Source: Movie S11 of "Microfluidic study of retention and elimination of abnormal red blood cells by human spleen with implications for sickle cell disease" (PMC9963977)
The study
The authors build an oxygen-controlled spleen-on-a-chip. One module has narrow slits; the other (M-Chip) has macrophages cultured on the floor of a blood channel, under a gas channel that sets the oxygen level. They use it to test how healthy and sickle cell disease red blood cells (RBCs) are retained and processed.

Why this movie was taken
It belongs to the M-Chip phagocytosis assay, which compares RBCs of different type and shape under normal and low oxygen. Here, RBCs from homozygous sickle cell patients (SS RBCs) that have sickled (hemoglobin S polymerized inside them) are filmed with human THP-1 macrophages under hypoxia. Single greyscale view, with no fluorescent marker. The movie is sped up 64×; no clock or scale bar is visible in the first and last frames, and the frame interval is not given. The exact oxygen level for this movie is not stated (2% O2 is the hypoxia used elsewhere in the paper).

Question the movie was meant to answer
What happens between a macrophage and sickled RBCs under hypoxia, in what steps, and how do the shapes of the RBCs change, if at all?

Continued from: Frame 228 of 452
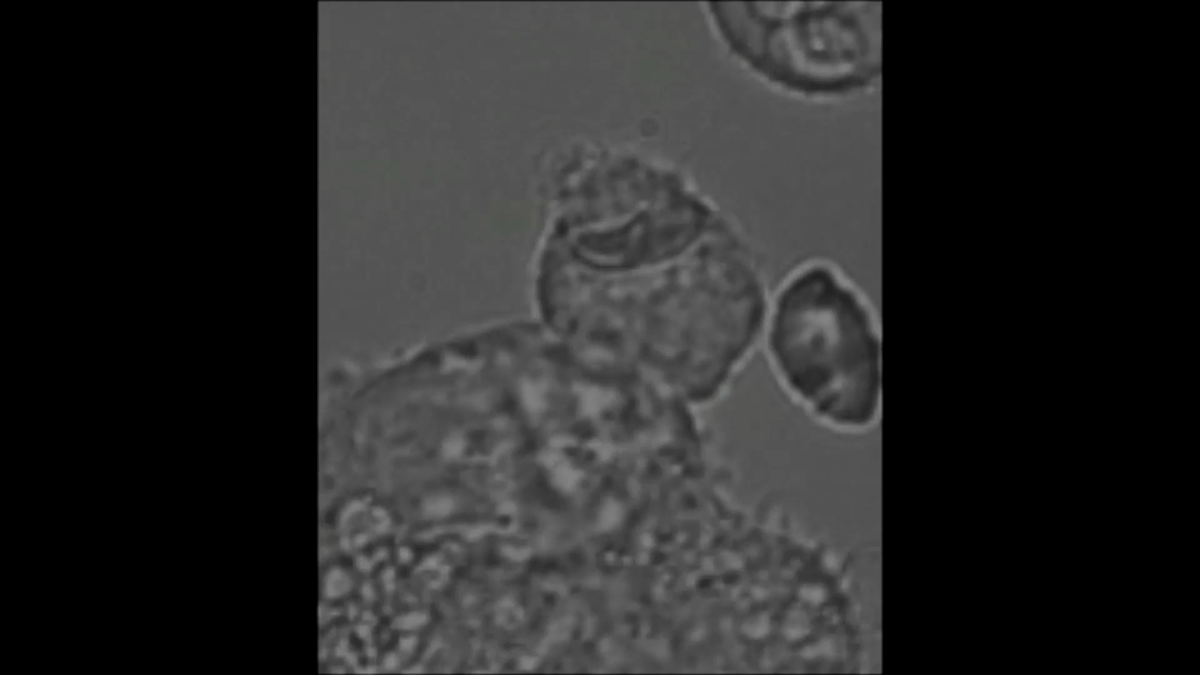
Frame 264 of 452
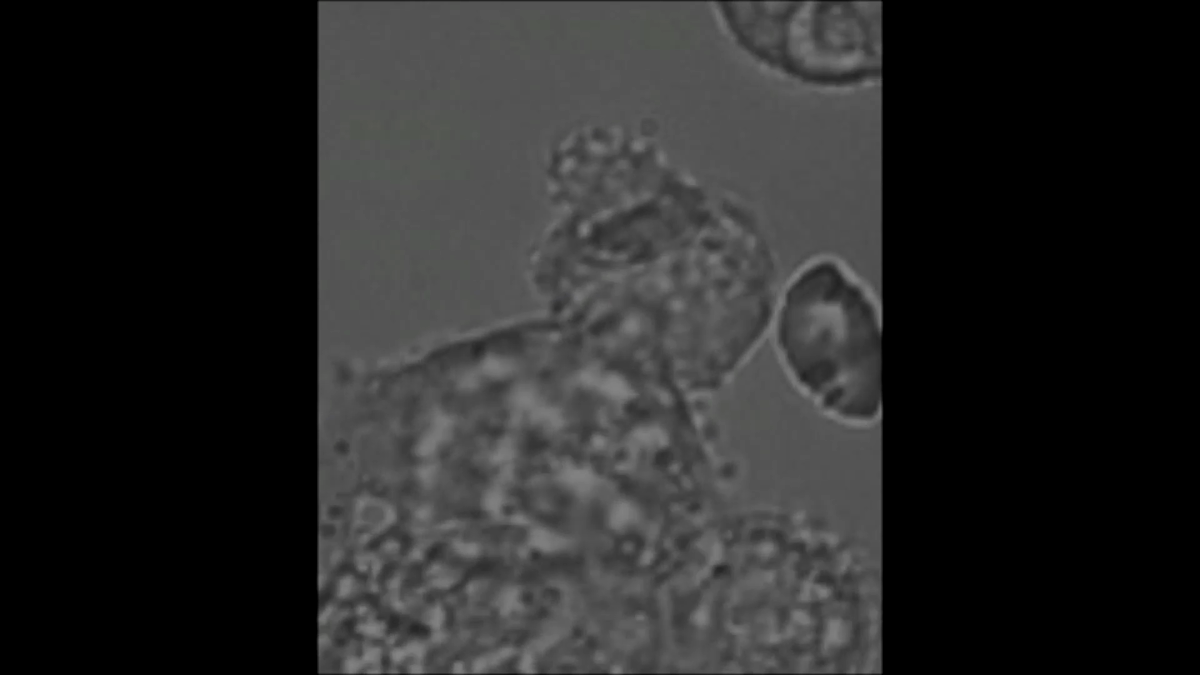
The macrophage lobe still holds the sickled RBC within its cup, but the cup is being remodelled rather than visibly sealed. The compact cap above the RBC narrows and rises into a granular, bubbly knob, and the notch between knob and lobe reopens, so my earlier suggestion of near closure was premature. The knob could be an actin-driven ruffle or a bleb-like protrusion of macrophage cytoplasm.

The sharp inner crescent brightens briefly with a focus shift, returns, then fades over the first half of the interval, and the RBC again reads as one elongated, tapered body. This argues against lasting folding and suggests the line came from overlap or tilt. Its blurrier outline probably reflects overlying membrane or a focus shift; neither digestion nor unsickling is shown.

The lobe's smooth rim turns rougher and its cytoplasm more granular, while the large macrophage's pale vesicles keep redistributing, though focus may exaggerate both. A free cell, probably an RBC, is carried over the plump RBC and then directly over the lobe and its cup, and drifts off on the far side within a few frames. Neither cell is dislodged and the visitor is not caught, so the knob does not readily grip a passing cell. The plump RBC stays unwrapped.

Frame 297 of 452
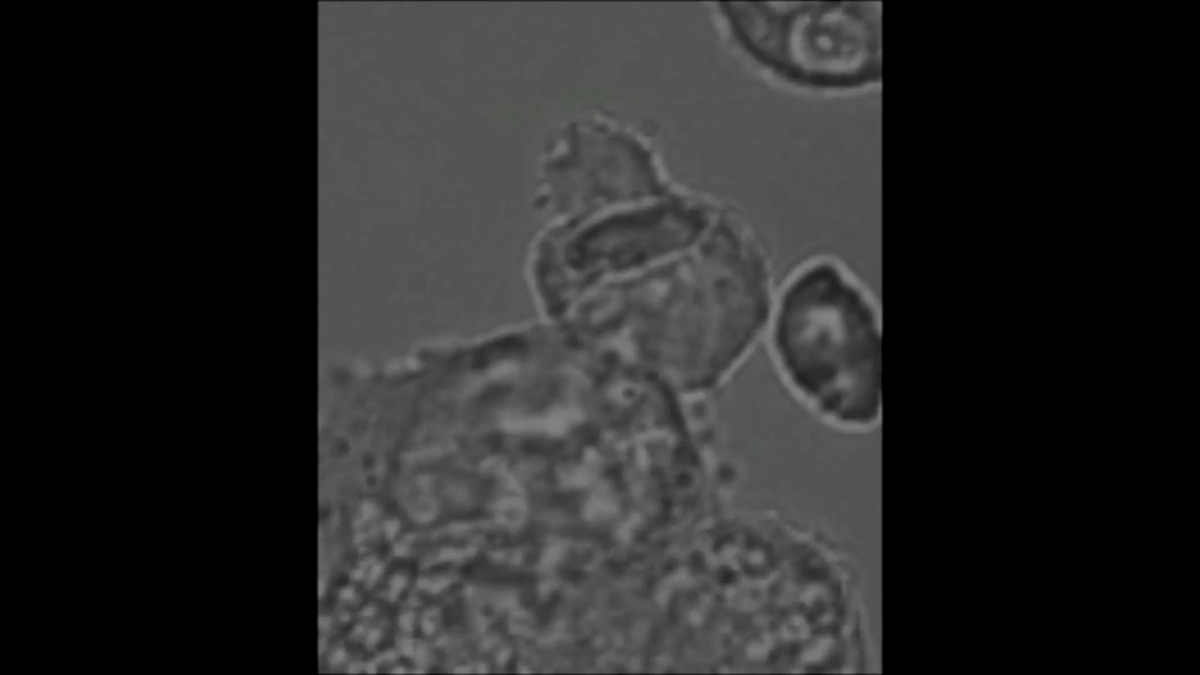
The macrophage lobe keeps the sickled RBC lodged deep in its cup, with its granular cytoplasm beneath the RBC and the knob above it. The RBC blurs midway and then returns as a dense, elongated body with a continuous bright border. That border could be closely fitted phagosomal membrane, but the free plump RBC has a similar optical halo, so sealing remains unproven. The RBC's length and tapered end persist, with no visible swelling or fragmentation, which fits hemoglobin S that is still polymerized.

The knob gradually loses its bubbly texture and becomes a smoother protrusion with a firm edge on one side and small projections on the other, probably as cortical actin reorganizes. The lobe's rim is smooth again, so the roughening I noted earlier was temporary or largely due to focus.

In the large macrophage, scattered pale areas give way to a persistent elongated clear area, perhaps merged vacuoles, and small ring-like vesicles shift nearby. None is clearly an RBC-containing phagosome. The plump RBC remains unwrapped.

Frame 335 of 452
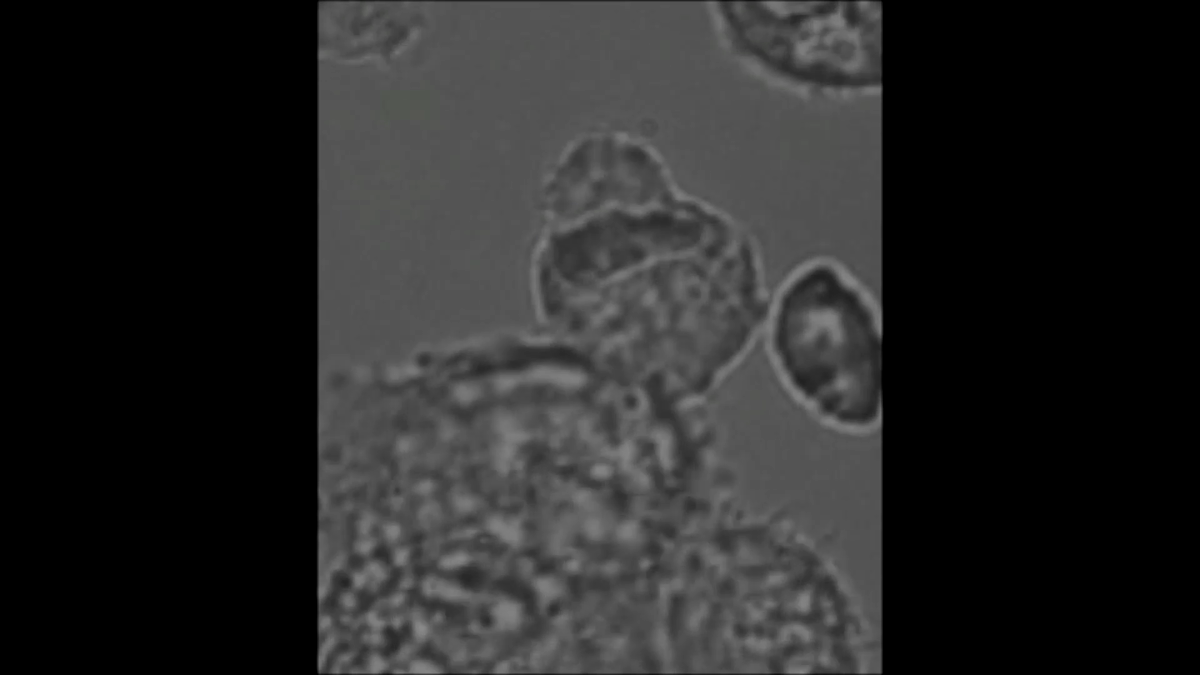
The macrophage lobe tightens around the sickled RBC, and the RBC starts to fit the space it is held in. The knob above it shortens steadily and turns from a ragged protrusion into a smooth dome seated on the RBC, probably as actin projections retract and cortical tension rounds the membrane. The RBC blurs briefly, then returns longer and thicker at one end, with a wavy upper border following the knob's base. Squeezing by the cup or rolling onto a broader face could explain this. Partial hemoglobin S depolymerization is possible but unproven, because the cell stays dense and elongated. A sealed phagosome is still not demonstrable.

The lobe's cytoplasm becomes more coarsely vesicular, which could reflect endosome and lysosome traffic or a focus shift. In the large macrophage, the clear area I called persistent opens into a ring and then disperses, while its border near the lobe lowers and forms a dark ridge, probably a cortical fold. The plump RBC remains free and unchanged.

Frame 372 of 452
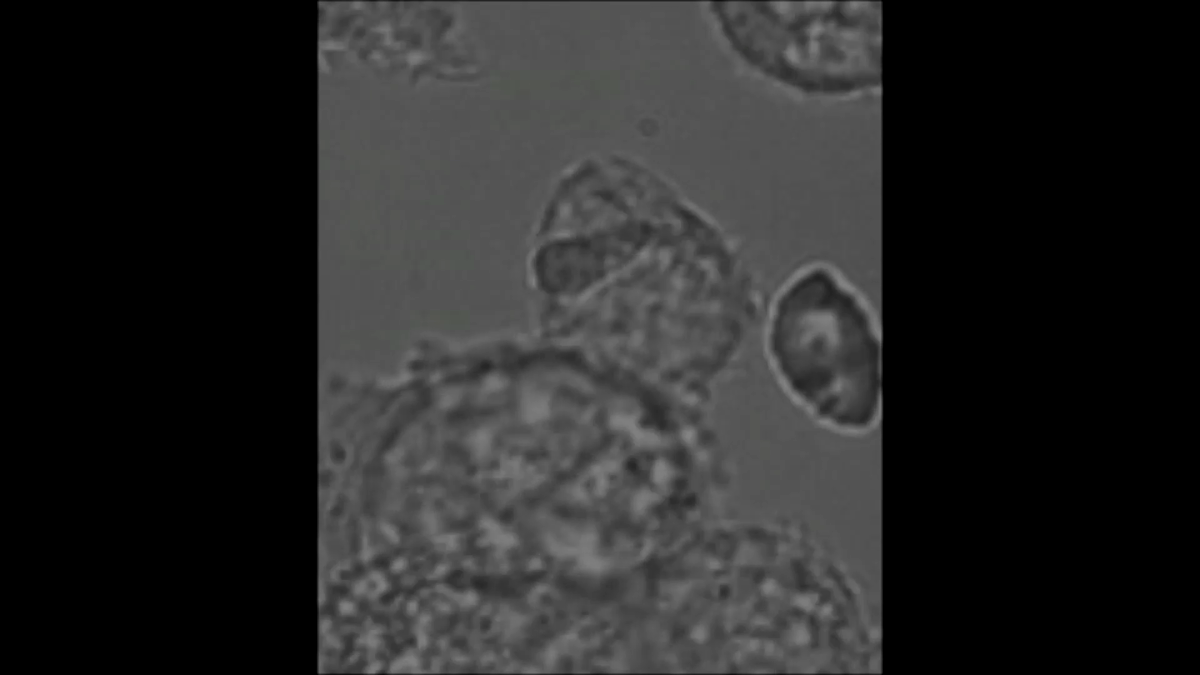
The macrophage lobe is merging its cap with the rest of the cell around the sickled RBC, the best sign yet that the cup is completing. The knob first flattens to a low peak, then broadens into a granular cone. Its notch with the lobe fills on one side and later the other, leaving nearly one outline, probably as actin-driven folds fuse or spread together. The RBC's blunt end still lies at the lobe's edge, so sealing is likely but unproven.

The RBC turns from a long, wavy band into a shorter, paler wedge whose thin end fades into cytoplasm. Compression, tilt or overlying membrane could cause this; hemoglobin loss or depolymerization remains possible. The free plump RBC stays sharp and unchanged, so a field-wide focus shift is unlikely to explain it.

The lobe's bright rim gives way to fine projections, suggesting flattening or renewed ruffling. Beneath it, the large macrophage's ridge broadens into a dome as its vesicles redistribute.

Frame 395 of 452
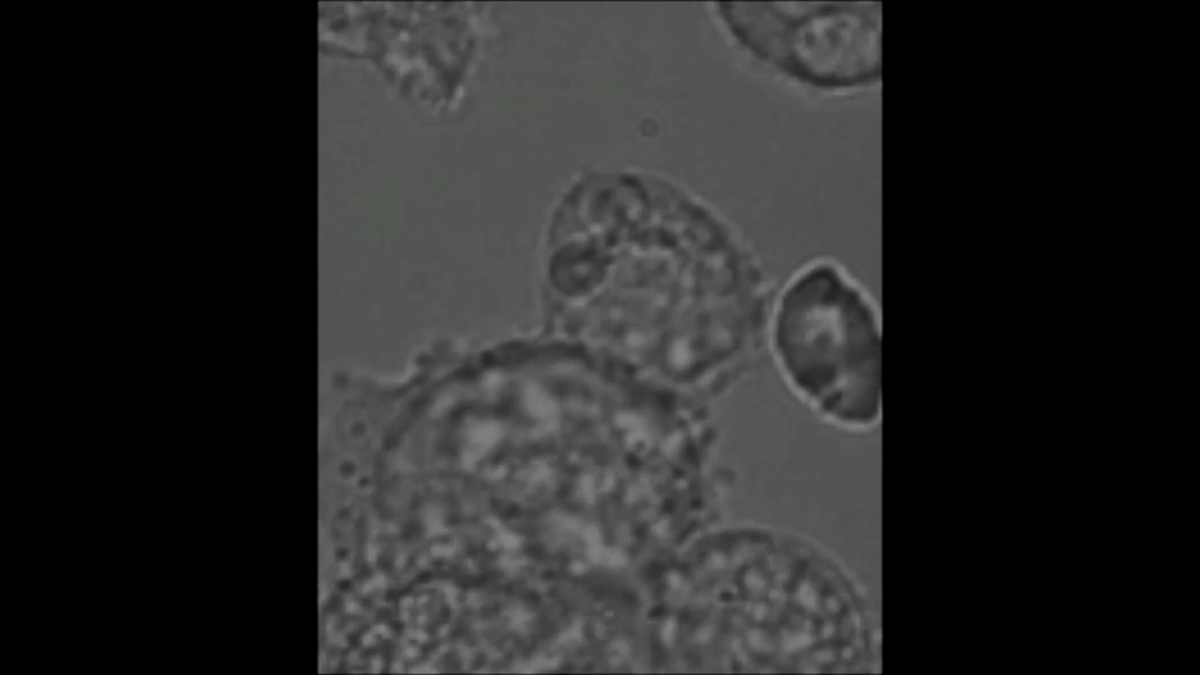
The macrophage lobe has probably completed its engulfment of the sickled RBC, which is now losing its elongated form. The cap and lobe share one smooth outline, and a thin macrophage margin passes outside the RBC's blunt end, which earlier reached the edge. This is the best evidence so far for a closed phagosome, though one focal plane cannot prove the seal.

The RBC is being drawn out rather than simply shortened. Its blunt end rounds into a compact body with a paler center, while its tapered portion thins to a dark, beaded arc that still runs from this body to a small dense tip. A dark branch then rises from the middle of the arc into the cap and curls into a ring there by the end. The ring is therefore probably RBC material, although a vacuole lying over the arc would look similar. Squeezing within the phagosome or early fragmentation could produce this; hemoglobin S depolymerization may contribute, and an end-on turn of the blunt part remains possible.

The free plump RBC keeps its shape and density, so the change is local to the engulfed cell. Larger pale vesicles appear in the lobe, possibly endosomal or lysosomal traffic, while a neighbouring macrophage extends a ruffled protrusion.

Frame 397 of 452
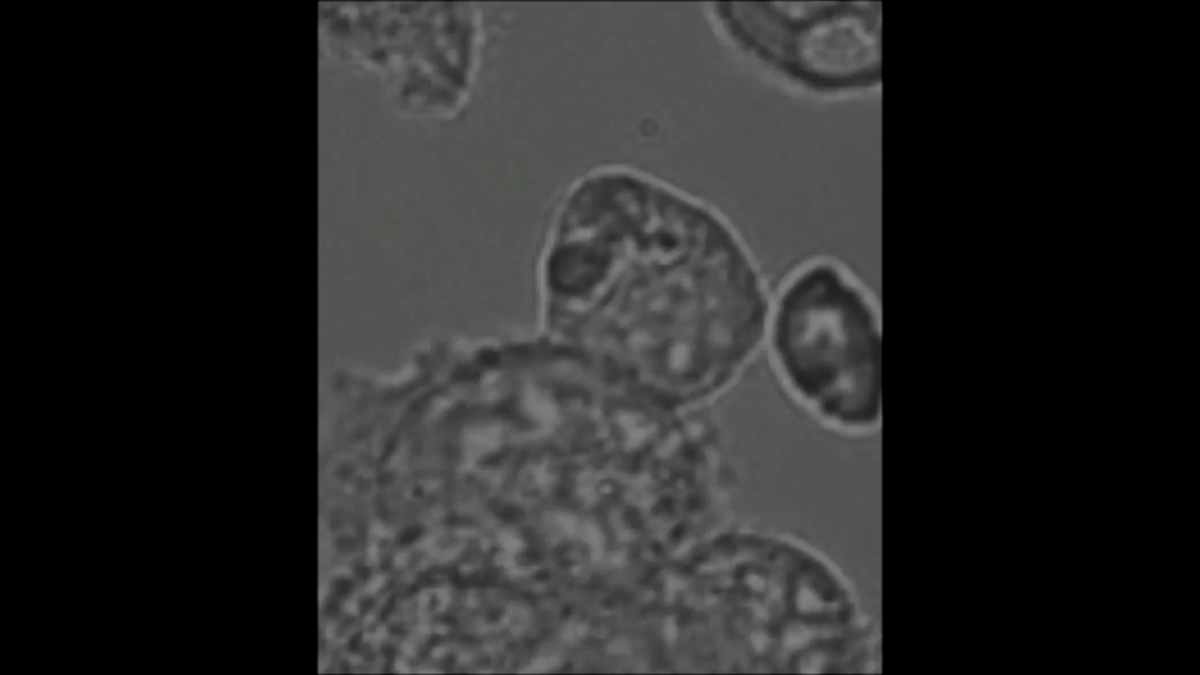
The macrophage lobe keeps the sickled RBC inside, with no new step in uptake. Contrast flips in every cell at once, including the free plump RBC, which pales and recovers, so this is a focus shift rather than physiology. It does help as a test: the lobe's margin stays continuous outside the RBC's blunt end at each focus level, strengthening the case for full internalization, though not proving the seal.

The RBC's compact, rounded body stays in place and now looks almost uniformly dense. The paler center I noted earlier was therefore probably optical and is not evidence of hemoglobin loss. Its rounding persists, but an end-on turn is still possible. The ring-like body in the cap loses its clear ring and darkens, much as the compact body does, while the lobe's vesicles stay pale. This tentatively favours an RBC-derived portion or fragment over a fluid-filled vacuole. The plump RBC touches or nearly touches the lobe without being wrapped.

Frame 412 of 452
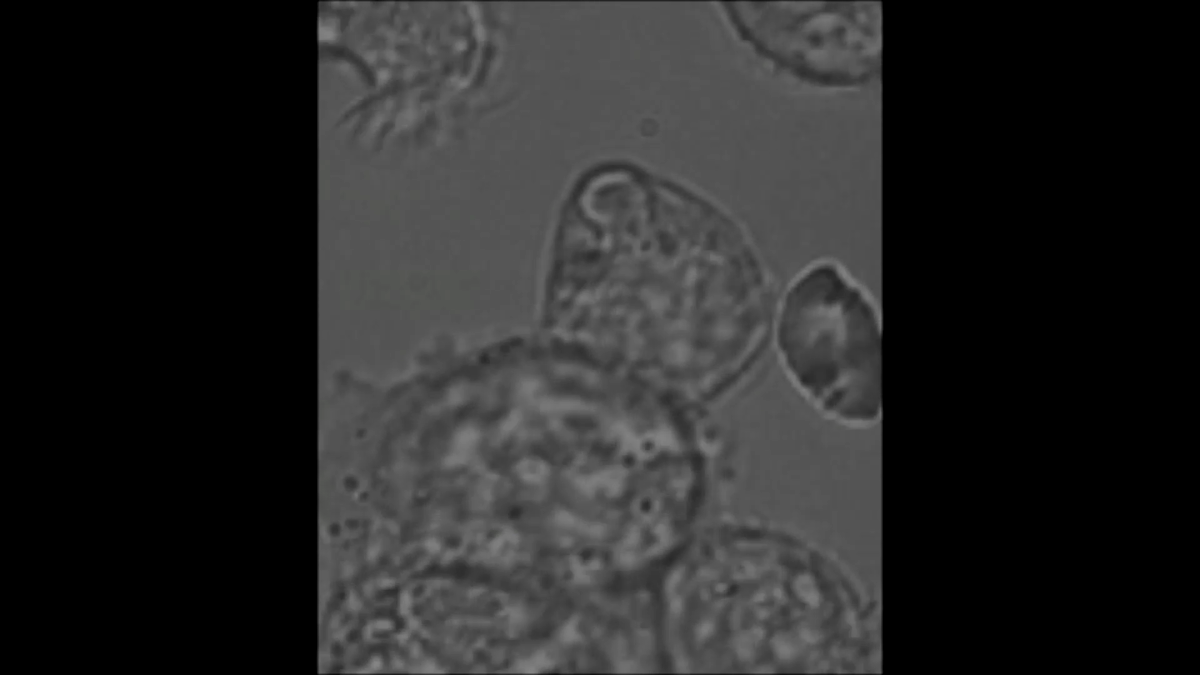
The macrophage lobe retains the engulfed sickled RBC, and nothing here shows that the RBC's contents are changing. Its compact body fades, darkens briefly, then fades almost into the cytoplasm, but the free plump RBC pales, recovers and pales again at the same moments. The focal plane is therefore shifting across the whole field. Under these conditions fading cannot be read as hemoglobin loss, membrane rupture or digestion.

At this focal level the ring-like body in the cap shows a bright, curved rim around a pale interior, which another level could turn dark. A vacuole and a portion of the RBC both remain possible. The lobe's margin stays one continuous outline around both structures, which fits internalization.

The plump RBC remains unwrapped, now with a narrow gap from the lobe, so no firm bond is evident. A neighbouring macrophage extends a spike that spreads into a fan of fine filaments, probably actin-based ruffling, with no RBC visible as its target.

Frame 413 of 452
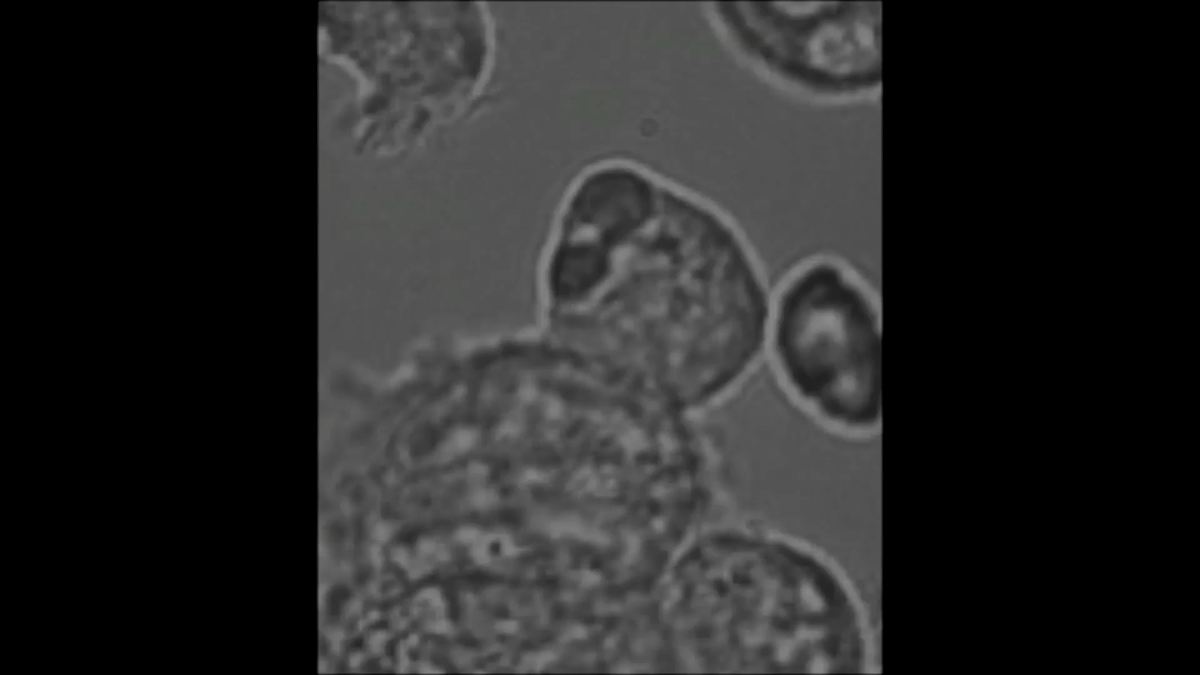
The macrophage lobe still holds dense RBC material inside, and this single-frame step is a focus change rather than a new biological event: every cell, including the free plump RBC, gains a bright rim at once. The new focal plane shows two smooth, dark bodies side by side under the lobe's continuous margin, one filling the cap and one just below it. The compact body that had faded is as dense as before, so its hemoglobin was never lost.

The cap's ring-like body now looks as dense as its partner, which makes an RBC-derived portion more likely than a vacuole. A dark neck joins the two, so the sickled RBC is probably pinched or folded into a dumbbell inside a phagosome; two separate fragments touching or overlapping would look similar. Either way its long spindle form is gone, whereas the plump RBC, its rim meeting the lobe's, remains unwrapped.

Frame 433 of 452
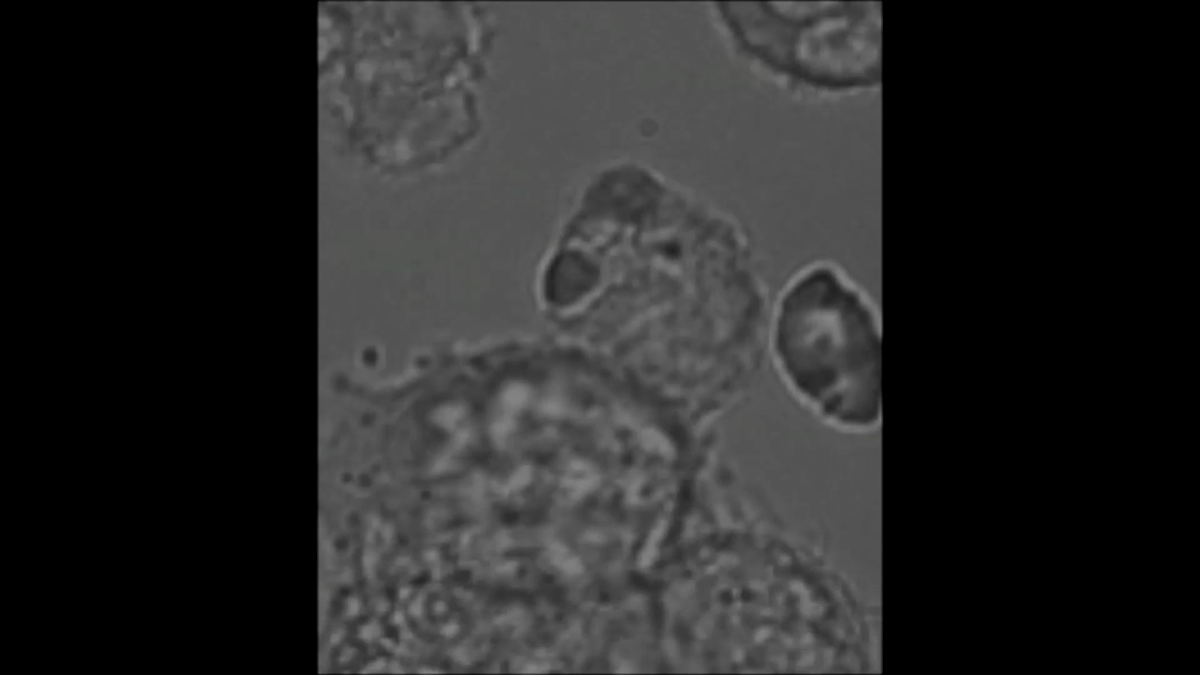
The macrophage lobe keeps the sickled RBC as two unequal internal portions, and they now look less connected than before. After an initial focus shift, the lower body stays compact, dense and sharply bordered, while the cap portion pales, then gradually darkens again as a blurrier, mottled mass. The dark arc that ran beneath the cap breaks up: pale, granular material comes to lie between the two portions, the neck is no longer visible, and a small dense granule is left alone where the arc's far tip had been. Fragmentation therefore gains ground over a single folded cell, with the granule perhaps a third, minor piece, although a link at another depth remains possible. The cap portion's recovery argues against lasting hemoglobin loss, and digestion is still not shown.

The plump RBC keeps its form and ends with a clear gap from the lobe, supporting contact without firm adhesion.

The neighbouring macrophage's fan of filaments fills into a rounded, sheet-like protrusion, probably as actin spikes give way to a lamella. In the large macrophage, a narrow pale cleft appears along one border and persists, perhaps a membrane fold or elongated vacuole.

